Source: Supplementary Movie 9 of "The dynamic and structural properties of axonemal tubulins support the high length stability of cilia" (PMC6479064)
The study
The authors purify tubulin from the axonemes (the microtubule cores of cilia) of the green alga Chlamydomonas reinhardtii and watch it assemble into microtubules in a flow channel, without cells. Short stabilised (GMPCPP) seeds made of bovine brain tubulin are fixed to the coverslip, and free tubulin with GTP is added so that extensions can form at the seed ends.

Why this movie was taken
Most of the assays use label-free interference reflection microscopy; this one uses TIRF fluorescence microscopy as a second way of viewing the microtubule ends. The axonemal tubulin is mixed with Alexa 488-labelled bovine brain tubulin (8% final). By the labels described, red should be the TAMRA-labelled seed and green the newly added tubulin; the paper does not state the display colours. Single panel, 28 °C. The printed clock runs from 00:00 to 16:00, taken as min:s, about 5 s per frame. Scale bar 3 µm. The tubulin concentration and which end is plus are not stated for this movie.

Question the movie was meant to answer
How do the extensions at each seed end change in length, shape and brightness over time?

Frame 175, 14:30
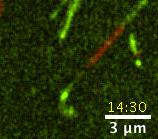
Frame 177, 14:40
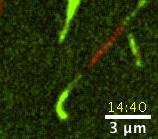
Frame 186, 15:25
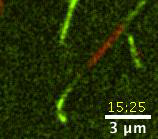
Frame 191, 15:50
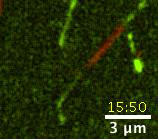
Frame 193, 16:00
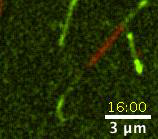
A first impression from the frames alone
A dense arc with micrometre-scale curvature forms within about 15 s and stays flexible. Seen: a bead near the old tip and a separate patch beyond it are joined into a continuous arc about 1.9 µm long turning about 90° (14:25-14:35). The arc opens, partly re-tightens, and later fades without shortening. Inference from those values: its radius is about 1.2 µm. Established: complete microtubules are too stiff to bend this way thermally, and isolated GDP protofilaments curl far more tightly (radius of tens of nm). The curvature is therefore intermediate, as expected for a few laterally bonded protofilaments, or for two lattices under mismatch strain. The far patch appearing before the gap filled is unexplained by simple tip growth.

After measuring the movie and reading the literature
Curved microtubule tip reappears beyond a dim gap
In one filament grown from cilia tubulin, a bright curved two-micrometre end appears within about 15 seconds, far part first; the curved end is already the paper's published example, and whether it truly forms so fast or only comes back into view near the glass is untested.

Untested first: nothing in these files measures height, so the mechanism below is inference from one event.

The observation holds. The dim lower extension carries, at 14:25, a bright bead near its old end and a separate patch about 1 µm further on; ten seconds later one bright arc joins them. The patch exceeds control areas (z 8.6, then 15.0). The arc is 2.2-2.5 µm long including the bead, begins tighter than the reader estimated (radius about 0.75 µm) and opens to about 1.3 µm. It fades without shortening.

The arc is not new. The paper prints it in Fig. 4i and reports 134 measured tips, read as unclosed sheets of several protofilaments. The reader's structural inference is thus the authors' own, and this movie cannot test it: the arc is saturated and bleaching confounds brightness. A similar shape is known with kinesin-5.

What the passages read do not describe is the order: far part first. The reader took the arc to form within 15 s. Its length suggests another possibility. The tip had advanced at 0.25-0.32 µm/min, which predicts 3.5-4.3 µm at frame 175; the filament measures about 4.0 µm. The outer part may have grown slowly out of the illuminated layer and then returned. Label-free Movie 1 shows a tip with reversed contrast, expected away from glass, before a dark patch and then a dark arc.

Several results speak against this. The length match holds in 1 of 2 TIRF events: in Movie 10 slow growth predicts 4.2 µm, 3.8 is seen, and a faint far tip stayed near 2.5 µm while the gap was dim, before the bright front ran outward in 25 s. That suits the authors' template filling better. In Movie 9 the fits differ by 0.8 µm; faint blobs near the later patch at frames 120 and 133, taken as noise, would if real put the tip there too early; and at 108-113 the extension brightened along its length, as filling would do. Reversed contrast was found in 1 of 2 axonemal label-free movies. The late fade, threefold in 15 s against about 92 s bleaching, coincides with dimming of a neighbour. Floating microtubules land here, so capture remains possible.

Curved tips appear in 3 of 3 other axonemal movies opened and not in the one bovine control. A reviewer asked about bending out of plane, and TIRF was the answer; TIRF also dims lifted filaments. Verdict: a published structure, with a modest, untested caution about how fast this one seemed to form.

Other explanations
A. Rapid infill along a faint protofilament template (the authors' model): about 30%. For: Movie 10, where a faint tip at 2.5 µm lies beyond a dim gap (z 4.7-14.4 in stack means to frame 137) before the bright front runs outward from 1.9 to 3.8 µm in 25 s; the whole-length brightening at 108-113 here. Against in Movie 9: nothing above background along the new arc in averages of frames 131-173 (z -1.1 to 1.0; single frame 172 z 2.0), though a swinging template would blur.
B. Capture of a floating piece: about 15%. For: a microtubule lands within one frame here (142-143) and material arrives top left at 172-176. Against: it needs end-to-end joining and a chance length match. The frame rate cannot exclude it.
C. Full microtubule held curved by the surface: about 6%. End near one spot at 187-192; but it opened freely at 176-186.
D. Focus, display or splice artefact: about 4%. Background, seed red and scale bar are steady at 174-176; a shared change in the later fade is not excluded.

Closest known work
Nearest: PMC6479064 (source, opened): same arc and same unclosed-sheet reading, curvature measured in 134 tips. Left as new: only the far-patch-first order in this event and the caution that its apparent speed may be a change of height.
PMC4600729 (kinesin-5, opened): plus ends curved at least 90 degrees in 34 of 47 microtubules with kinesin-5, 0 of 38 with kinesin-1; they straighten and join the lattice. Same kind of shape and reading; differs in needing a motor.
PMC7041679 (CLASP2, opened): binding to curved protofilaments; no micrometre arcs in the passages read.
Search openings only, not opened: PMC7387542, PMC8713758, PMC11451753, PMC6510761.

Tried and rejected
The first Movie 1 contrast box was misplaced and its bright-spot counter missed the obvious white tip; discarded. The corrected detector finds it (55 of 181 frames with a bright blob anywhere, some unrelated to tips), with 1 of 181 frames in bovine Movie 2 and 0 of 251 in Movie 7. The first far-patch search picked the bead; redone in a check. Mask circle fits were biased by width; replaced. Path lengths at frames 114, 120, 133 were set aside as noise, although 120 and 133 end near the later patch. Protofilament counting (saturation, bleaching) and persistence length (few frames, end possibly touching glass) were not attempted. Lattice mismatch strain could not be tested.

